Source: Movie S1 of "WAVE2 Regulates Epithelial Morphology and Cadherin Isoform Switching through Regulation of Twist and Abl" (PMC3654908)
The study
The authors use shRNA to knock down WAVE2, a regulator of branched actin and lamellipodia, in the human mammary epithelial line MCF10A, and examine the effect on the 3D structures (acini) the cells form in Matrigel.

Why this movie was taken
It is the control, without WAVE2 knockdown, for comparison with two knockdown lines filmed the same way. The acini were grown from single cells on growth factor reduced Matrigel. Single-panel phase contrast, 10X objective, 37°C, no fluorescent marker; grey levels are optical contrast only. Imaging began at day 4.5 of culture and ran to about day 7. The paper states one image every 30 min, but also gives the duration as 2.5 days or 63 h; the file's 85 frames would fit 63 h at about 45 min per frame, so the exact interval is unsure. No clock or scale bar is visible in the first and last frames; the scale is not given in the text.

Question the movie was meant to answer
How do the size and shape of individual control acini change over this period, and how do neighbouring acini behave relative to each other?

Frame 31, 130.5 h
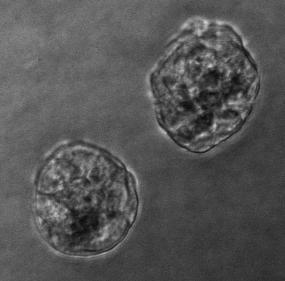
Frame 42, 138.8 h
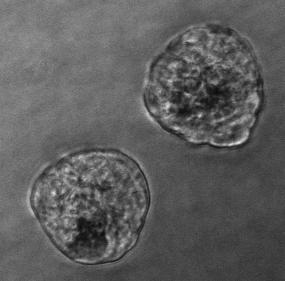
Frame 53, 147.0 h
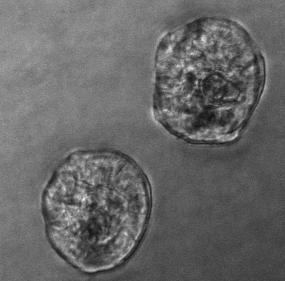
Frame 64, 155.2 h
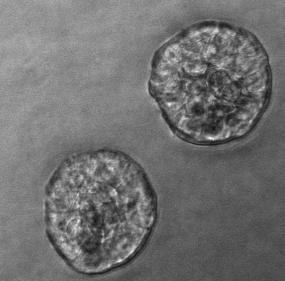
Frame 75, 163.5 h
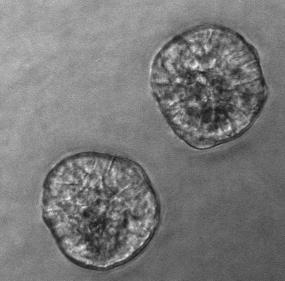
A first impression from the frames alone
Cells in both acini stop exchanging places within the same few hours. Up to about 144 h the internal pattern is mostly replaced between images. By about 151 h most of it carries over, and rim changes and whole-ball shifts also slow, in two acini that never touch. The shared timing suggests either a culture-age transition from a fluid-like to a solid-like epithelium (maturing junctions, polarity or basement membrane) or a field-wide cause such as medium depletion, temperature or focus. A steadier focus would not slow the rims. If biological, it would date the end of rearrangement in control acini to about day 6.

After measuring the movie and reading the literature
Two neighbouring breast-cell balls settle down together
In one film of normal breast-cell balls, the changing pattern inside both balls (2 of 2) becomes several-fold longer-lived around day 6, while of two WAVE2-depleted balls filmed the same way one stays unsettled and the other settles only partly and late.

The boldest claim kept is that the interior of 2 of 2 control acini, in one movie, becomes several-fold more persistent around day 6. Three needed tests cannot be run here: tracking of nuclei, separation of culture age from medium age, and a second control movie. The change is therefore seen; its cause and the exchange of cell places are untested.

Frame-to-frame interior correlation rises from about 0.3 to 0.75-0.85 (upper right) and from about 0.45 to 0.75-0.8 (lower left), with midpoints at 146 and 145 h and a 10-12 h ramp. It survives local registration. Patches become trackable, and rims slow three- to fourfold. Pattern still turns over within about 12 h, so the acini slow rather than stop.

Background texture shows no matching step, and added noise or blur hardly lowers late correlation. A slow rim-contrast change that levels off near the settling is a remaining blemish and may bias the midpoint. A segmentation rim measure dates the slowing 5-7 h earlier than the threshold-free one, so shared timing is firm only for interiors.

In-plane rotation does not explain the early scrambling: a full-circle search recovers synthetic turns but little here. Out-of-plane tumbling remains possible.

The knockdown movies, filmed under the same stated protocol, show the control-like step in 0 of 2 acini. KD1 stays low; KD2 climbs to 0.68 at the end, nearing control values at 45 min but not at 3 h. WAVE2 loss at most delays or weakens settling, and size and continued growth confound the comparison.

Maturation of the acini fits best (about 0.5), with smoother outlines and all motion measures falling. Several results weaken it. The lead of the lower acinus is not secure for the interior. Its area plateaus about when it settles. Radial striation rises mostly later. Medium was changed to L15 at day 4.5, and controls in ordinary culture grow until day 8 (Fig 3C), unlike these. A medium or field-wide cause keeps about 0.3.

The source passages and Figs 1-3 report size and lobes, not motion; Figs 4-7 and S1-S8 were not opened. The nearest result opened is the moving-to-immotile change in ovarian cancer spheroids. New here is an hour-scale time course in two breast acini. The two papers on mammary acinus rotation could not be opened, so even that may be known.

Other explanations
(a) Field-wide cause (ageing of L15 medium, cooling, stress), about 0.3. FOR: both balls share one well and their interior timing cannot be told apart; L15 was added as filming began; control size plateaus in the film, while Fig 3C shows control diameter rising from day 6 to day 8. AGAINST: KD1 stays mobile and both knockdown acini keep growing under the same stated protocol, but one run is not proven and they may be in other wells.

(b) End of whole-ball tumbling rather than of cell exchange; about 0.35 that tumbling is the main early motion, and compatible with either cause. In-plane rotation is largely excluded: the best rigid match over +-180 degrees gives only 0.29-0.40 (UR) and 0.38-0.52 (LL) in frames 25-48 with median angles below 4 degrees, while synthetic 12-90 degree turns are recovered at 0.69-0.82. AGAINST full exclusion: those matches exceed the null (max 0.25-0.27), so a small in-plane part exists, and out-of-plane tumbling cannot be tested.

(c) Focus, noise or brightness, about 0.07 as main cause. AGAINST: checks. FOR: the slow rim contrast change levels off close to each ball's settling, so the midpoint may be biased.

(d) Changed frame interval, about 0.03. In UR late lag 8 exceeds early lag 1, which needs more than an eightfold change, and the change is a 10-12 h ramp.

(e) Chance agreement: 1-2 h within 63 h is roughly 3-6% under uniform timing (inference), weak because n = 2 and maturation is age-linked. (b) and (e) can coexist with the others, so values do not sum to one.

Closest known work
Nearest opened: PMC8358442 (passages). Ovarian cancer spheroids mature from a 'moruloid' state with intercellular movement to a smooth 'blastuloid' state with a lumen, immotile cells and a basement-membrane-like coat. Same: moving to still, smoother outline. Differs: cancer cells in suspension, 24 h and 1 week cultures compared. What is left as new: the hour-scale time course of slowing inside two individual non-cancer breast acini.

PMC4686989 (passages): model paper citing Tanner 2012 and Wang 2013 on rotating mammary acini. Those two (PMC3277511, and PMC3538193 recalled from memory) could not be opened; whether they already report when motion ends is unchecked.

PMC3972096 (passages): MCF10A time-lapse to day 5 in collagen/Matrigel; mentions rotation during acinus formation; no settling time in the passages read.

Abstract openings only: PMC4684506 and PMC9465044, basement-membrane maturity and mechanics of MCF10A acini; PMC8115695, collective back-and-forth motion in human mammary organoids.

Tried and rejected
- Focus, noise or brightness as the source of the step: rejected as main cause.
- Duplicated frames: none. Interval change: unlikely.
- In-plane rotation as sole cause of early scrambling: rejected with a positive control.
- LL leading UR as proof of separate clocks: withdrawn for the interior, since four of five paired intervals clearly include zero and the fifth touches it.
- Knockdown acini 'never settle': withdrawn; KD2 rises to 0.68 at the end and also shows a brief high spell near frames 22-25.
- Size or whole-ball shift as the reason knockdowns lack the step: outer-zone and registered 41-px window tests leave the contrast, but thicker balls may still blur more.
- Growth stop as trigger: against in UR, not excluded in LL.
- Radial organisation as trigger: rises later and gradually.
- Shared lamp fluctuations as proof of a single run: inconclusive.
- Cropped small acinus in KD1 as size-matched comparison: unusable, moves through the window.

